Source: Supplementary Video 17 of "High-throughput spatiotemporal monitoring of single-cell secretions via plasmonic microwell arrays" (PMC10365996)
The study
The authors build a label-free imaging chip, a gold film with nanohole arrays under open PDMS microwells, to follow the shape of single cells and the material they release at the same time.

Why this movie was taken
It is part of the cell-death experiments. A single human K562 leukaemia cell sits in a microwell (200 µm diameter in the standard design) on unfunctionalized gold nanoholes, in medium with 50 ng/ml human TNF-α and 100 nM SM-164, a treatment used to induce apoptosis. This is the greyscale transmitted-light (near-infrared LED, about 850 nm, ×20 objective) time-lapse; no fluorescent marker. The large bright and dark ring is the microwell border. The yellow line is the cell boundary drawn by a machine-learning segmentation. The matching release map is a separate video. One frame every 2 min; the printed clock runs from 0 to 446 min. No scale bar.

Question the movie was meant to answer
How do the shape and appearance of a single treated cell change over time, if at all?

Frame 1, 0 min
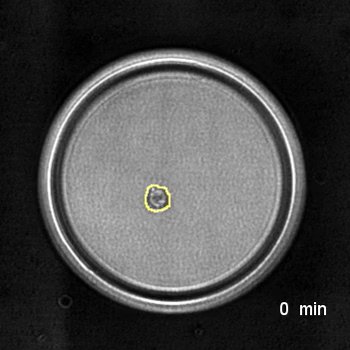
This is one K562 cell, a non-adherent leukaemia cell from the erythroid-myeloid lineage, resting on the gold floor of its own microwell and held in shape by a cortex of actin and myosin under the plasma membrane. In work on other cells, TNF-α binding to TNFR1 normally favours survival: cIAP1/2 ubiquitinate RIPK1, which supports NF-κB signalling. SM-164, a bivalent Smac mimetic, drives loss of the cIAPs and blocks XIAP, so the same receptor can instead assemble a RIPK1–FADD–caspase-8 complex and activate executioner caspases. These caspases cleave ROCK1, among other targets, so the cortex contracts, the membrane blebs and the cell shrinks; later the membrane may leak. K562 cells carry BCR-ABL, which is known to raise their resistance to apoptosis, so death is not certain.

For now the cell looks intact. It is compact and nearly round, roughly 20 µm across if the well is the standard size, with a sharp edge and a granular, refractile interior that suggests cytoplasm still distinct from the medium. A small bump on one shoulder could be an early bleb or ordinary surface irregularity; a single frame cannot separate them. Without a marker, neither caspase activity nor membrane permeability can be read directly, so shape, size and internal contrast must carry the evidence.

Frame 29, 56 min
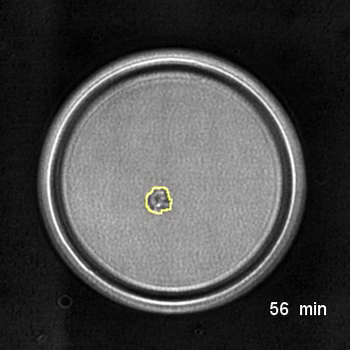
The cell is holding its size and probably still regulating its cortex normally, with no sign yet that executioner caspases have taken over. Its outline keeps reshaping from one two-minute frame to the next, from slightly oval to flat-sided to almost round and back to irregular, yet its projected area stays on average within a few per cent of the starting value and it barely moves. These reversible changes fit local shifts in actomyosin tension in a living, non-adherent cell, although slow rolling or outline error could add to them. The early shoulder bump is gone by 4 min, which favours a transient surface protrusion or a change in orientation over the onset of sustained blebbing.

By 56 min one side looks notched and the interior patchier, but one frame cannot show that this will last. The quiet hour does not mean the drugs have failed: in liver cancer cells, SM-164 at this same concentration removed cIAP1 within 1 h while XIAP levels hardly changed (PMC3519882), whereas caspase-8 complex assembly and visible death often take hours. That upstream signalling would be invisible here.

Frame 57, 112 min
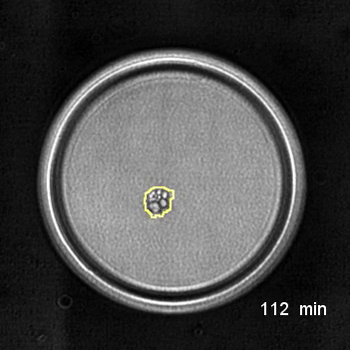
The cell has probably entered the execution phase of apoptosis, with its cortex now driving sustained blebbing. It stays compact and granular through 78 min, and the notch seen at 56 min smooths away, so that notch was not a lasting change. At 80 min it pushes out a first small bright bleb, and by 84 min it is lumpy. Between 88 and 94 min it stretches along a different axis almost every frame, first toward one end, then sideways into a forked shape, then into a lobed wedge. By 96 min it has drawn back together, and by 112 min it is a cluster of rounded, dark-edged lobes.

In other cells, caspase cleavage of ROCK1 is needed for forceful contraction and blebbing (PMC8087448); pressure then pushes membrane out where it detaches from the cortex. Repeated extension and pull-back within minutes suggest that contractility, and so ATP, persists. The footprint is now about 30% larger than at the start, which probably reflects spreading lobes, though swelling is possible. A single ballooning membrane, as in lytic death, is absent. Whether the lobes are attached blebs, separated apoptotic bodies or internal vacuoles cannot be resolved here.

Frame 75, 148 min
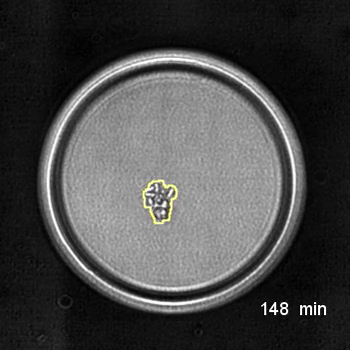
The cell is moving from surface blebbing to breaking up its body, as expected in the later execution phase of apoptosis. Its rounded cluster tapers by 118 min, then lengthens abruptly between 122 and 124 min. By 132 min the lobes at one end have become narrow and rod-like, and by 148 min they splay outward, one jutting from the shoulder. The opposite end keeps a blunter lobe that may hold the bulkier contents. Lobes projecting past the body make internal vacuoles a poor sole explanation.

Unlike the pull-back after 94 min, this elongation is not reversed. Actomyosin pressure may still drive it, but the rod shapes could also be membrane protrusions stiffened by microtubules, which in other cells reorganise during the execution phase (PMC5713361). The footprint has grown by about 40% since 112 min, which fits spreading lobes better than uniform swelling. The lobes stay clustered and refractile, so wholesale loss of contents seems unlikely, though smaller leaks would be invisible. No fragment has clearly drifted free.

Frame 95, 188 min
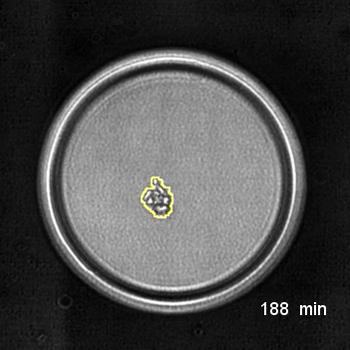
The dying cell is still reworking its lobes rather than shedding them, so the break-up I suggested at 148 min has not yet produced separate bodies. The jutting shoulder lobe swings in alongside the others by 154 min and briefly swings out again at 162 min. From about 154 to 168 min thin, bright rods on the opposite flank reach a little beyond the drawn outline, and by 170 min they have drawn in or tilted out of view. The blunt end keeps its place, perhaps because it holds the bulkier contents. This back-and-forth suggests flexible, attached lobes; residual actomyosin contraction, which would need ATP, could move them, but so could passive swinging. The rods may be slender protrusions, though lobes turned edge-on could look similar.

Between 184 and 186 min the body shortens in a single step, partly reversing the earlier elongation, and leaves one narrow stalk with a small knob at its tip. It faintly resembles the beaded protrusions of apoptotic monocytes, but those appear in numbers and grow up to eight times the cell's length (PMC4490561). The footprint falls by about a tenth, which fits retraction or lobes stacking in depth and argues against progressive swelling. The lobes remain refractile, so gross emptying is still unlikely.

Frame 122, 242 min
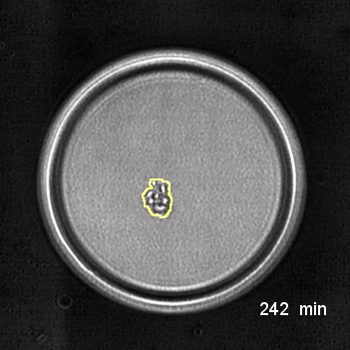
The dying cell has gone nearly quiet: after the vigorous remodelling before 188 min, its lobes now shift only slightly, and the blunt end and overall footprint barely change over 54 minutes. The active phase of blebbing has probably ended. ATP may be running low, or caspases and other proteases may have dismantled too much of the actomyosin cortex for it to contract. A settled, crowded cluster stuck to the gold could look equally still, so the slowing alone cannot identify the cause.

The main change is at the narrow end, where an elongated lobe stands more upright by 216 min and lies beside the small knob through 242 min. This weakens my beaded-stalk reading at 188 min, since the knob and stalk may have been two overlapping lobes. No fragment leaves the cluster. The lobes stay sharply refractile without ballooning, so there is no visual sign of gross secondary lysis, although slow leakage would be invisible here.

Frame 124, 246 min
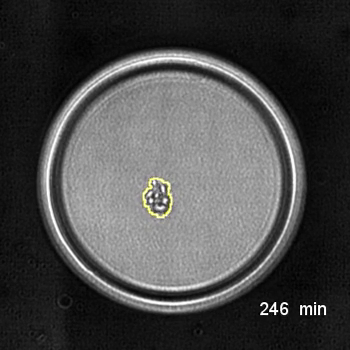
The dying cell stays in its quiet late-apoptotic state, and these four minutes add no clear new step. The lobes of the blunt end keep the same arrangement and the overall footprint holds. At the narrow end, the elongated lobe and the knob beside it lean very slightly by 246 min, a shift barely above frame-to-frame variation. Movement confined to that end suggests its lobes are more loosely held than the rest, so passive swinging would explain it without renewed actomyosin contraction, though weak residual contraction cannot be excluded.

The lobes remain sharply refractile, with no ballooning membrane and no fragment leaving, so the remnant still shows no visible sign of gross secondary lysis. So short an interval cannot tell whether the cell has lost its ATP or cortex, or is only pausing between bursts of remodelling.

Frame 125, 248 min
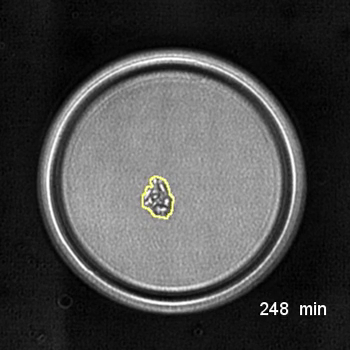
The dying cell looks abruptly rearranged after about an hour of near-stillness, but this may not be a movement of the cell at all. Within two minutes the compact cluster appears as a broader wedge: the rounded lobes on one flank give way to slanted, elongated ones, a ring-like lobe appears near the centre, and the footprint looks about 13% larger. The rim of the microwell, which is not alive, changes in the same frame by about three times more than in any earlier step, so a focus or stage step probably accounts for much of this new look.

If part of it is real, a late burst of actomyosin contraction would imply that some ATP remains, while a weakened cortex or attachment giving way would let the lobes slump or roll passively. One such frame cannot overturn the view that active remodelling has ended, and the apparent growth is weak evidence for swelling. The lobes stay refractile and together, with no membrane balloon, so gross lysis is not evident.

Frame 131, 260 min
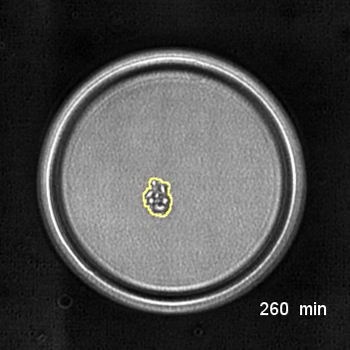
The dying cell has probably stayed in its quiet late-apoptotic state all along. The wedge-like appearance lasts from 248 to 258 min and ends in one frame at 260 min, when the lobes reappear in almost exactly the arrangement they had at 246 min, with the long lobe and knob side by side at the narrow end and the same blunt end. The microwell rim shifts at 248 min and shifts back at 260 min, so a temporary change in imaging is the simplest explanation for both steps.

This removes most of the support for a slump, early swelling or a burst of contraction at 248 min; a real slump would be unlikely to restore every lobe to its place. A loosely attached cluster jolted to a second resting position and back cannot be excluded. The unchanged arrangement on either side instead suggests that the lobes hold their positions firmly, by connection to each other or by sticking to the gold. The lobes remain refractile and together, so neither fragment release nor gross lysis is evident.

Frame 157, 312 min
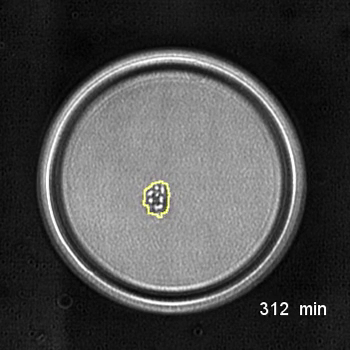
The dying cell is slowly compacting, and its narrow end is losing its separate lobes. Until 286 min the cluster keeps its 260 min shape, with the knob and long lobe still projecting. By 294 min both sit closer to the body, by 304 min the cluster is a compact oval, and at 312 min it is shorter and slightly narrower than at 260 min, with one flatter flank. The footprint has fallen by about a tenth, gradually and without any sudden step, so this looks like creep rather than renewed blebbing.

Weak residual actomyosin contraction could draw the lobes in, but so could loose lobes folding over the body or stacking in depth. Water loss following potassium and chloride efflux, typical of apoptotic shrinkage in other cells, may also contribute; projected area alone cannot show volume loss. The lobes remain refractile, and no detached fragment or membrane balloon appears, so compaction is favoured over swelling lysis, though slow leakage would go unseen.

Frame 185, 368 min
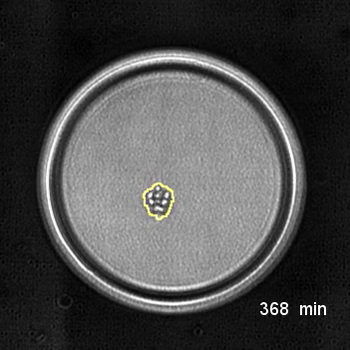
The dying cell makes one more rearrangement, then settles into a rounded rosette of lobes. It stays compact with one flat flank through 322 min. From 324 min the long lobe on that flank tilts outward, by 330 min it juts from the side, and by 340 min it has folded back against the body, leaving the cluster slightly wider. From 340 to 368 min the lobes barely move.

The jutting lobe could be a late bleb pushed out by residual actomyosin pressure, which would imply some remaining ATP, but an existing lobe swinging out and back is likelier: the long lobe leaves its old place as the jutting one appears, and about the same number of bright-centred lobes is present before and after. Such a swing needs only a loose attachment. The footprint regains about 7%, which weakens my 312 min suggestion of water loss and favours lobes having been stacked in depth.

The new stillness probably reflects a failing cortex or energy supply, but this late swing followed a long quiet stretch, so the calm may not be final. The lobes remain refractile and clustered, with no visible fragment release or gross lysis.

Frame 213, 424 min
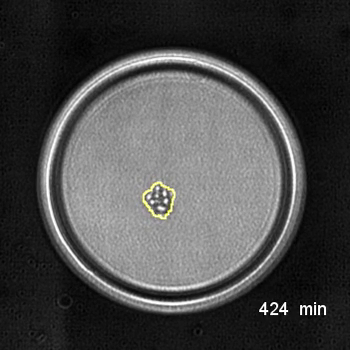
The dying cell now behaves like a largely inert apoptotic corpse. Its lobes keep the same neighbours throughout these 56 minutes, and only slow creep remains: the rosette becomes slightly more angular from about 396 min, tapering toward its blunt end by 424 min. A side lobe seems to stick out a little further at 414 min and less at 424 min, but that is within what outline error could produce.

The lobes now change less from frame to frame than during the quiet spell after 188 min, and no major rearrangement has followed the one that ended at 340 min. Lasting failure of the cortex or energy supply is therefore more likely, though not proven. Slow settling of soft lobes would explain the creep without actomyosin contraction.

No phagocyte is visible in the well to clear the remnant; in culture, such corpses go on to secondary necrosis (PMC5713361). Here the lobes remain refractile, with no ballooning or fragment release, so gross lysis is still not evident, though slow leakage would be invisible.

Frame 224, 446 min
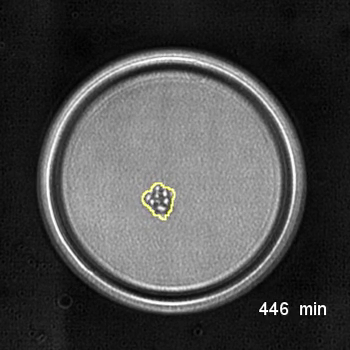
The dying cell stays an inert-looking apoptotic corpse to the end of the recording. Its lobes keep the same neighbours and bright centres for these 22 minutes, and the slightly sharper tip at the tapered end at 446 min is no larger than the outline's flicker. The calm since 340 min has now lasted over 100 minutes, which further favours lasting failure of the cortex or energy supply, although ATP was never measured.

Overall, the cell stayed compact for more than an hour, blebbed from 80 min, remodelled vigorously until 186 min, then only crept and compacted apart from one lobe that swung out and back at 324–340 min. It did not visibly shed a fragment. That sequence fits caspase-driven apoptosis after TNF-α and SM-164, but shape alone cannot prove caspase activity or exclude a regulated necrotic contribution. The still-refractile lobes argue against gross secondary lysis by 446 min, though slow leakage would be invisible here.

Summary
In other cells, SM-164 depletes cIAPs and blocks XIAP, so TNF-α signalling through TNFR1 can form a RIPK1–FADD–caspase-8 complex. Executioner caspases then activate ROCK1, and actomyosin contraction drives blebbing (PMC8087448). None of these molecules is visible here; the movie shows only the cell's shape and refractility.

The K562 cell stayed compact and granular through 78 min, with small reversible outline changes. It put out a first bleb at 80 min, stretched along changing axes from 88 to 94 min, drew back by 96 min and was a cluster of lobes by 112 min. It lengthened abruptly at 124 min, rod-like lobes splayed out by 148 min, and the body shortened in one step at 184–186 min. It was then nearly still, and compacted slowly by 312 min. One lobe swung out and back at 324–340 min, leaving a rosette that barely changed through 446 min, probably an inert corpse. The wedge-like look at 248–258 min appears and vanishes together with a shift of the well rim, and the lobes return to their 246 min arrangement, so it is probably an imaging change. The lobes stayed refractile and clustered, with no obvious fragment release or gross lysis.

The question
The movie answers the question clearly for this cell: its shape and appearance changed strongly and lastingly. A nearly round, granular cell (0 min) became a splayed, lobed body (148 min), then a tighter cluster (246 and 312 min) and finally a settled rosette (446 min). Most change fell in one vigorous phase from 80 to 186 min, and the cell never regained its smooth outline.

The movie only partly supports the cause. The sequence fits apoptosis, and two cells the same study labels necroptotic look different, staying pale without becoming a cluster of bright lobes. The matching release map shows severalfold stronger signal around the cell at about 120–190 min than after 240 min, but it also shows signal at 38 min, while the cell looked intact, so it cannot be read simply as membrane leakage. Without a caspase or membrane-permeability marker, or an untreated cell, the movie cannot prove the pathway or attribute the change to the drugs. One cell cannot show typical timing, and projected area cannot measure volume.

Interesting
A lobe swung out and back at 324–340 min, more than two hours after vigorous remodelling stopped. Residual ATP-driven contraction or passive swinging of a loosely attached lobe could explain it; the similar lobe count before and after favours the second. The event is clear, its cause uncertain. Adding blebbistatin or a ROCK inhibitor during the quiet phase, alongside an ATP sensor, would separate these.

The lobes apparently stayed together for over five hours. Persistent membrane bridges or sticking to the gold may prevent dispersal; I am moderately sure no sizeable fragment left, but not that the lobes remained connected. Three-dimensional membrane imaging, gentle flow and a non-adhesive surface would test this.

The remnant's footprint nearly doubled by about 160–170 min and at 446 min was still about 45% larger than at 0 min, although apoptotic cells usually shrink. Lobes spreading sideways could hide volume loss, or swelling could offset it. I am fairly sure about the area but not the volume. Quantitative phase imaging with volume measurement, plus a membrane-impermeant dye and caspase reporter, would distinguish shrinkage from swelling or leakage.

